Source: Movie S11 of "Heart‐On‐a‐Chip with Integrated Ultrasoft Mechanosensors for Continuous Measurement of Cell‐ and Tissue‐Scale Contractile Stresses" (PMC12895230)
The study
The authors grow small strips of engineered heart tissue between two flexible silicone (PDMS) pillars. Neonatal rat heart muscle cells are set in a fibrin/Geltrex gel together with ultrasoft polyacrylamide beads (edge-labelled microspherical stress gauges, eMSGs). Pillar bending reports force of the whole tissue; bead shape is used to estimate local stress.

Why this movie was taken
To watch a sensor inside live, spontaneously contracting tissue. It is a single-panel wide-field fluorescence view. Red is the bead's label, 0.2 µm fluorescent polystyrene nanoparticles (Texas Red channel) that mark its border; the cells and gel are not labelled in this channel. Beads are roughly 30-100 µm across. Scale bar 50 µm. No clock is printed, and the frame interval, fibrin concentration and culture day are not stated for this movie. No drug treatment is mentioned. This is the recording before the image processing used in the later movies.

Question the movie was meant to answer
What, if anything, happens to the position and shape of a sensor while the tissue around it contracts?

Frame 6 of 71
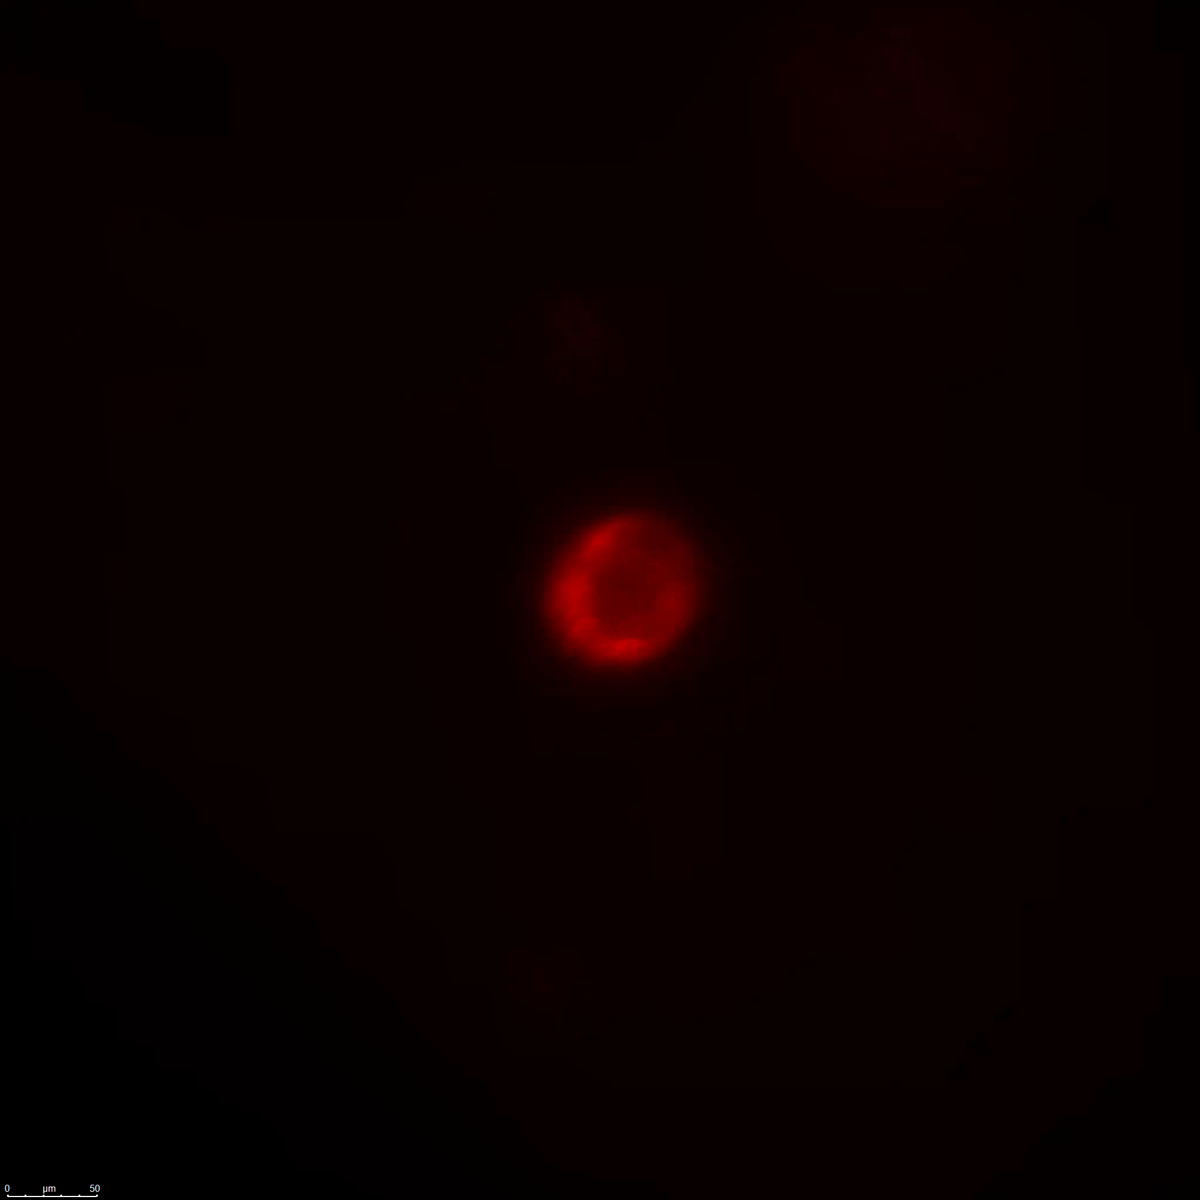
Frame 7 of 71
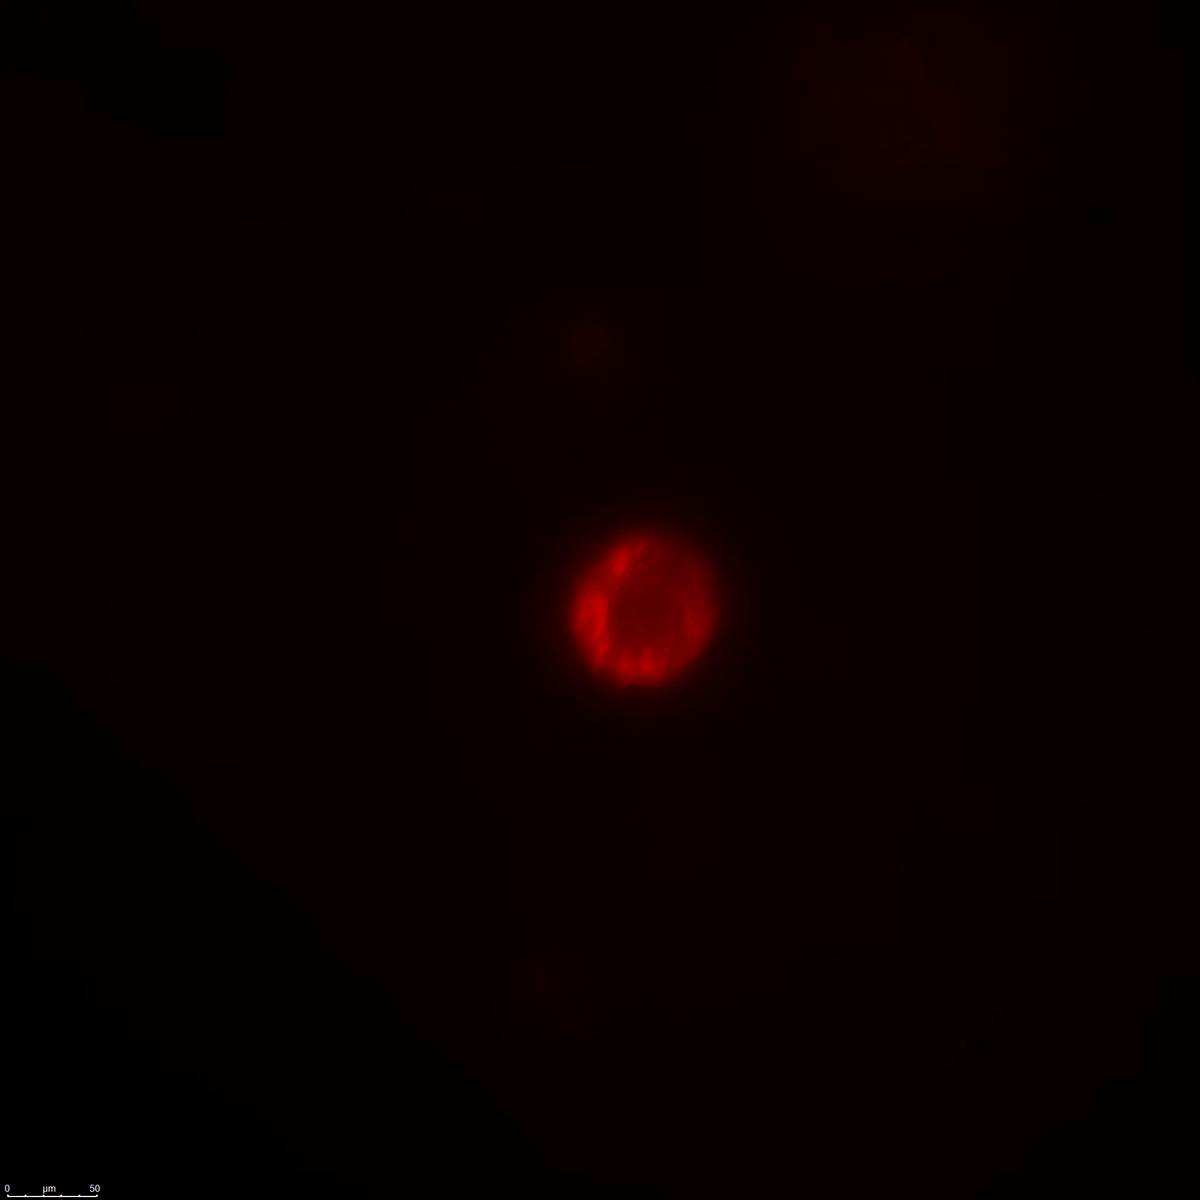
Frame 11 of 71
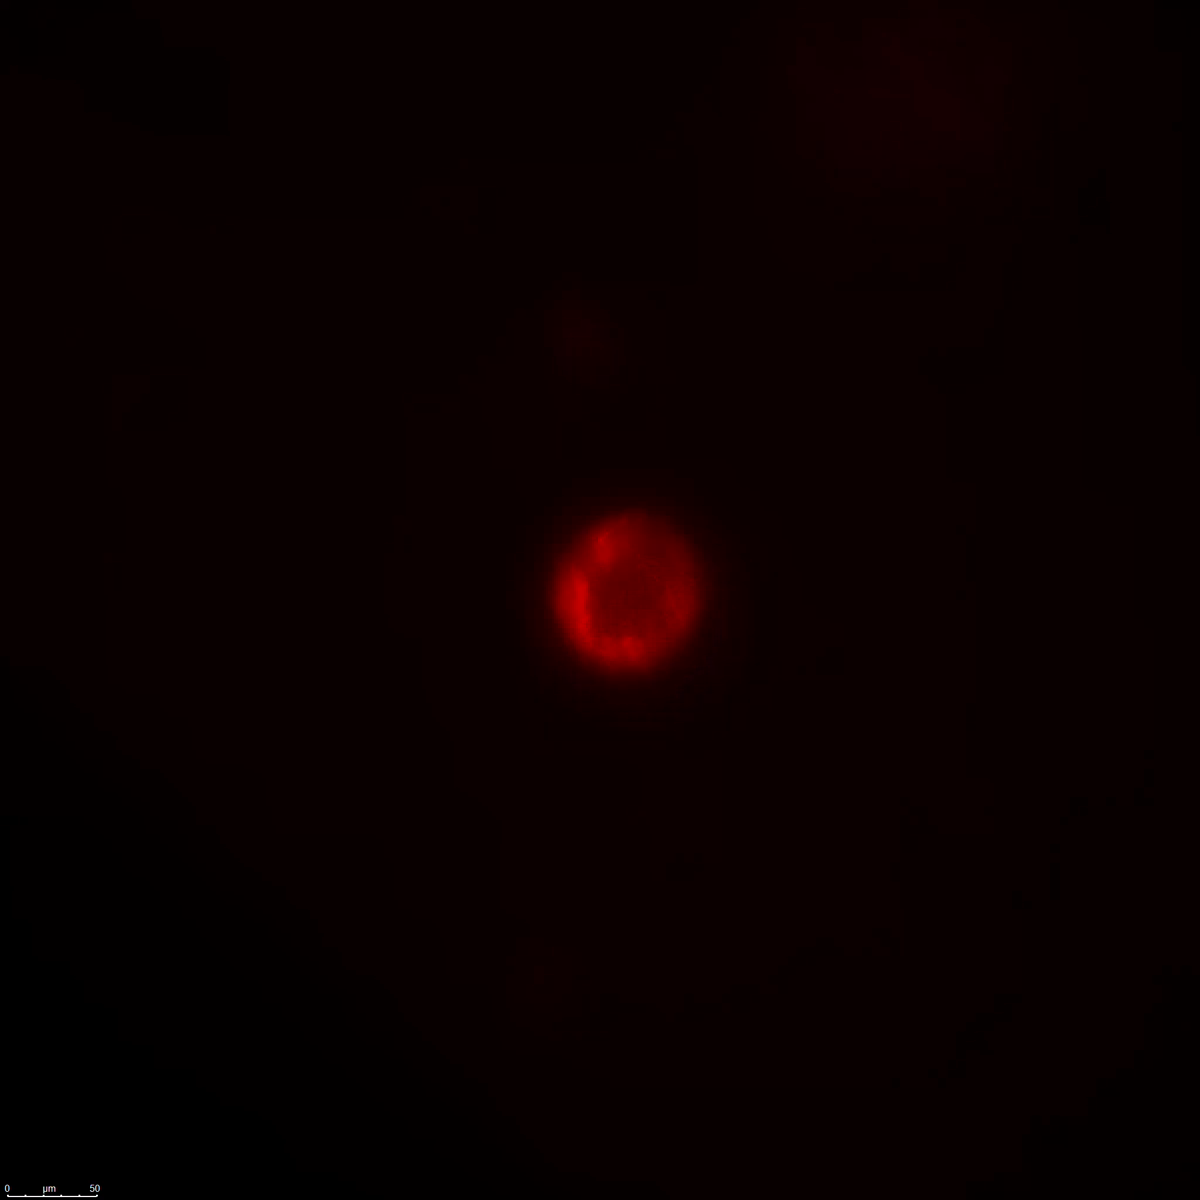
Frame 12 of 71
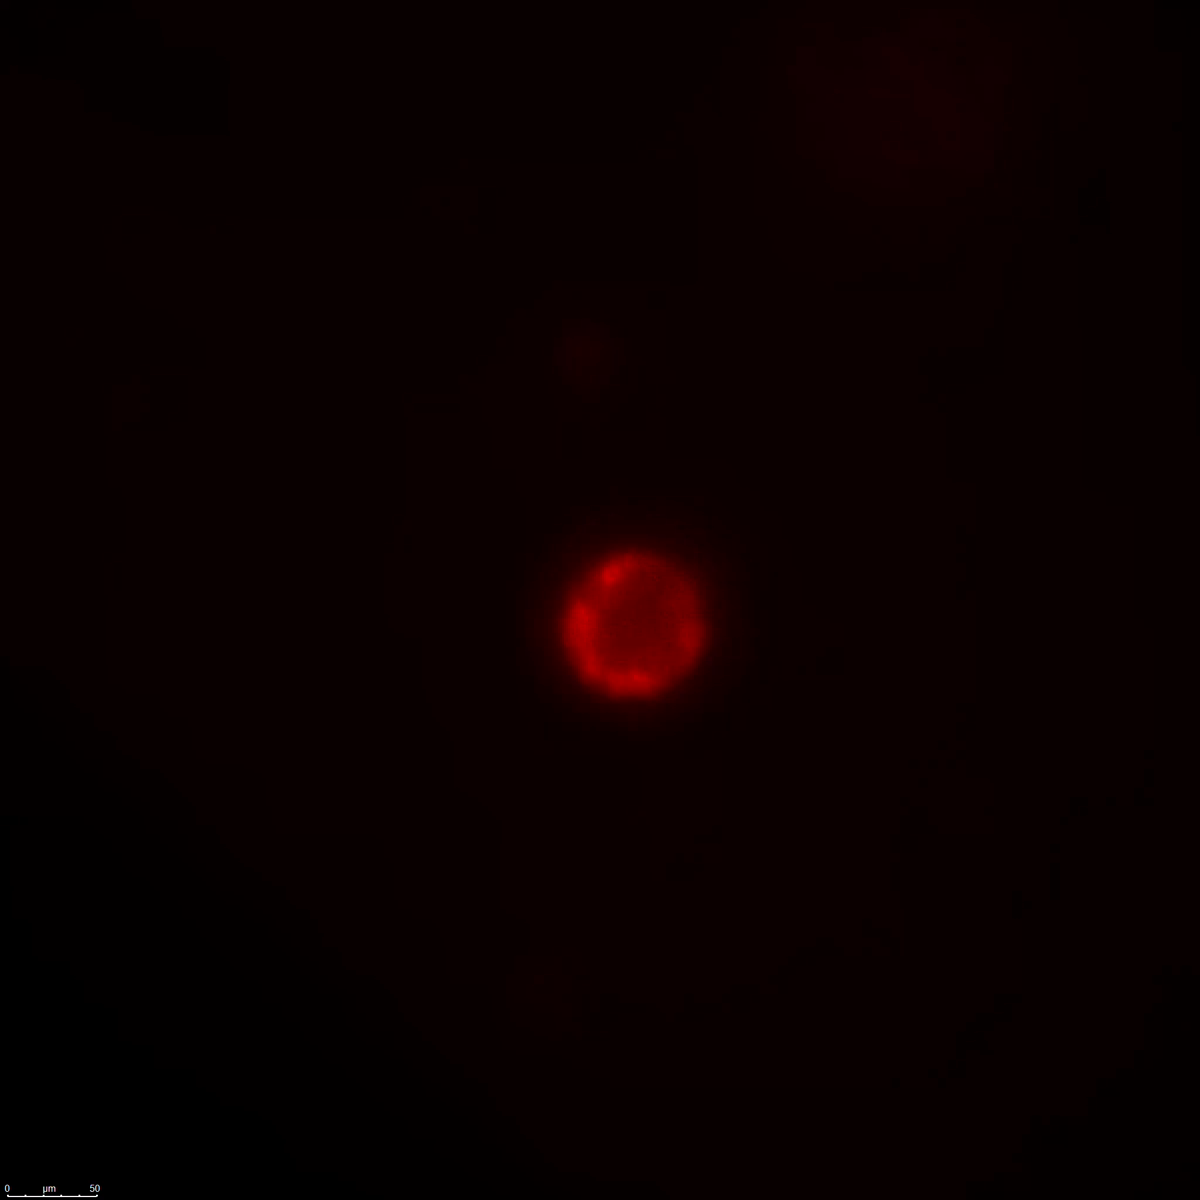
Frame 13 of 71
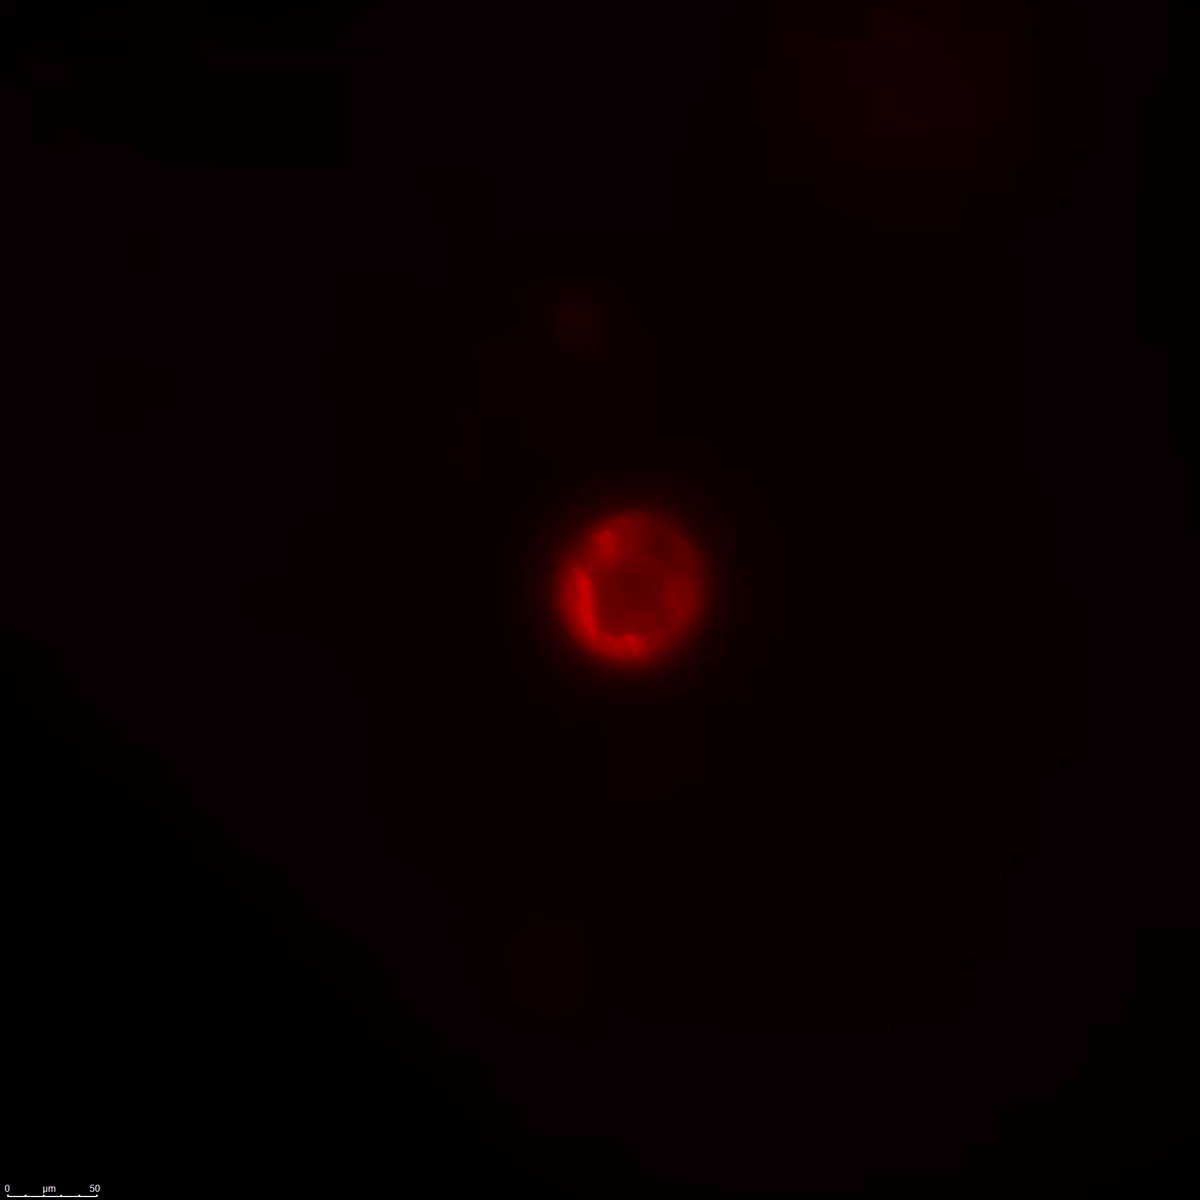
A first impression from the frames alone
A fast bout, a pause, then slower beats whose intervals may shorten: looks like bout termination with pacemaker warm-up. Movement starts near frames 5, 10, 13, 17, 21-22, 24-25, then 33, 42, 50, with 57, 63 and 70 from the notes. The intervals are about 5, 3, 4, 4-5, 3, then 8, 9, 8, 7, 6, 7. This is more ordered than random irregularity: closely packed beats stop abruptly, the tissue rests, and the slower beats then tend to come closer together. Established knowledge: fast driving can suppress an automatic pacemaker (overdrive suppression), which then warms up; re-entry or triggered calcium release can also produce bouts that stop suddenly. Inference: a transient fast source may have driven the first six beats, with a slower automatic source taking over from frame 33. One bout and integer-frame timing make the trend weak.

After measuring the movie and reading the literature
Heart tissue switches beat rhythm and motion path
In one lab-grown strip of rat heart tissue, a fast uneven run of beats gives way to beats about half as frequent, and an embedded bead then follows a different path in each beat, which may mean that beats began from a different place.

Start with what cannot be settled. Where each beat began was not recorded: S11 shows one bead, without calcium or voltage, at about three frames per beat, through one change of rhythm. Any statement about pacemakers is inference.

The rhythm is real. Tracking gives twelve upstrokes: six at intervals of 2.4-5.1 frames, then intervals of 9.1, 9.0, 8.1, 6.6, 5.8 and 7.5. The bead relaxes over a similar number of frames in both stretches, so the camera clock was not rescaled, though one frame may be missing near 11-12. The gap after the bout is no longer than the next, the bead is still recovering in frame 1, so the bout probably began earlier, and the last interval breaks the shortening. Overdrive suppression, which predicts the longest gap first, is therefore weakly supported (10-15%).

The tracks add something. The five slow beats share one path: right by 12-16 px, then up and left. I fitted each beat to that path with its timing and size left free. Each slow beat, predicted from the other four, fits to about 1 px (5 of 5). The other seven miss by 3.8 px (frame 17) to 14.4 px (7 of 7). Faint objects elsewhere move with the bead, so this is tissue motion. The last beat starts from rest, as slow beats do, yet misses their path by 14 px, which argues against rate or leftover tension as the whole cause.

Several measurements weaken a neat two-source story. The seven other beats are not one class: frame 17 is intermediate, two leftward offsets are only 2.7 px, the loop clearly reverses in only one of six bout beats, and peak directions overlap. I hold a changed site or route of activation at about 55%.

No other movie repeats the sequence (0 of 5), though 3 of 5 are irregular, and none can test the bead path. In S6 the calcium gradient is positive in 2 of 7 transients and negative in 5, but the fits are poor.

The text passages read say nothing of rhythm in S11. Figure 7F probably plots frames 31-61, the slow beats only (r = 0.99 at one threshold, 0.8 at three, failed at one). The nearest known result, PMC4452796, already reports fast runs, pauses and shifting origins in rat cultures on PDMS; PMC4160570 reports bursts in rat engineered tissue. What is left is the bead's path changing with rhythm, in one bead. Simultaneous bead and calcium imaging at 100 frames/s over many transitions would test it.

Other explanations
1. Overdrive suppression with warm-up (the reader's): about 10-15%. For: 9.0, 8.1, 6.6, 5.8. Against: the first gap is not the longest (9.1 and 9.0), and the last interval lengthens to 7.5. Needs deliberate pacing; not done. Could coexist with a source change.
2. Re-entry or triggered release driving the bout: possible identities of the early source, not separable here. Intervals of 2.4-5.1 frames disfavour stable re-entry.
3. One irregular pacemaker, path altered by rate or incomplete relaxation: about 20%. For: the bout beats vary among themselves and leftover offset exists. Against: beat 70 starts from rest (offset about 0 px) and misses the slow path.
4. Same source, different conduction route or local block: included in the leading explanation; cannot be separated from a new source.
5. Frame-timing fault: about 5%. The background step at frame 13 (8.04 to 7.38) leaves the bead unchanged (24.79 to 24.82), as video coding would; one dropped frame near 11-12 possible.
6. Sampling phase faking the path difference: under 5%; phase was left free in the template test.

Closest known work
PMC4452796 (opened by passages), nearest: neonatal rat monolayers on PDMS, 2.8 activation sites on average in 30 s, site changing between beats, 'occasional pauses between bursts of faster beats'. Same: fast runs, slower stretches, shifting origin. Differs: 2D, calcium mapped, no embedded bead.
PMC4160570 (opened by passages): rat engineered heart tissue with 50 nM epinephrine, bursts at 4.4-4.6 Hz for 8-10 s and 30-40 s inactive. Same: bursting in 3D rat tissue. Differs: stable burst rate, silence between; no motion path in passages read.
PMC9541716 (opened by keyword): beating variability; nothing on this in the body text. PMC9135279, PMC7511828 (abstracts only): pacemaker-origin software; motion vectors in stem-cell sheets.
Left as new: only the change in bead path with rhythm, in one bead.

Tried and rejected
Rescaled clock: rejected; a single dropped frame near 11-12 not. Bead-only or focus artefact: rejected (faint objects unreliable before frame 13 from compression). Special pause: rejected. Bout beginning at frame 5: not supported. Sampling phase: rejected by free-phase template. Reversed loop as a class marker: failed, clear in 1 of 6 bout beats. Peak direction as a class marker: overlaps. Aspect ratio: not used, motion blur. Full sequence elsewhere: 0 of 5. S6 gradient: too noisy to carry the claim. Nothing in 8 keyword searches infers beat origin from an embedded bead; that is a thin search.

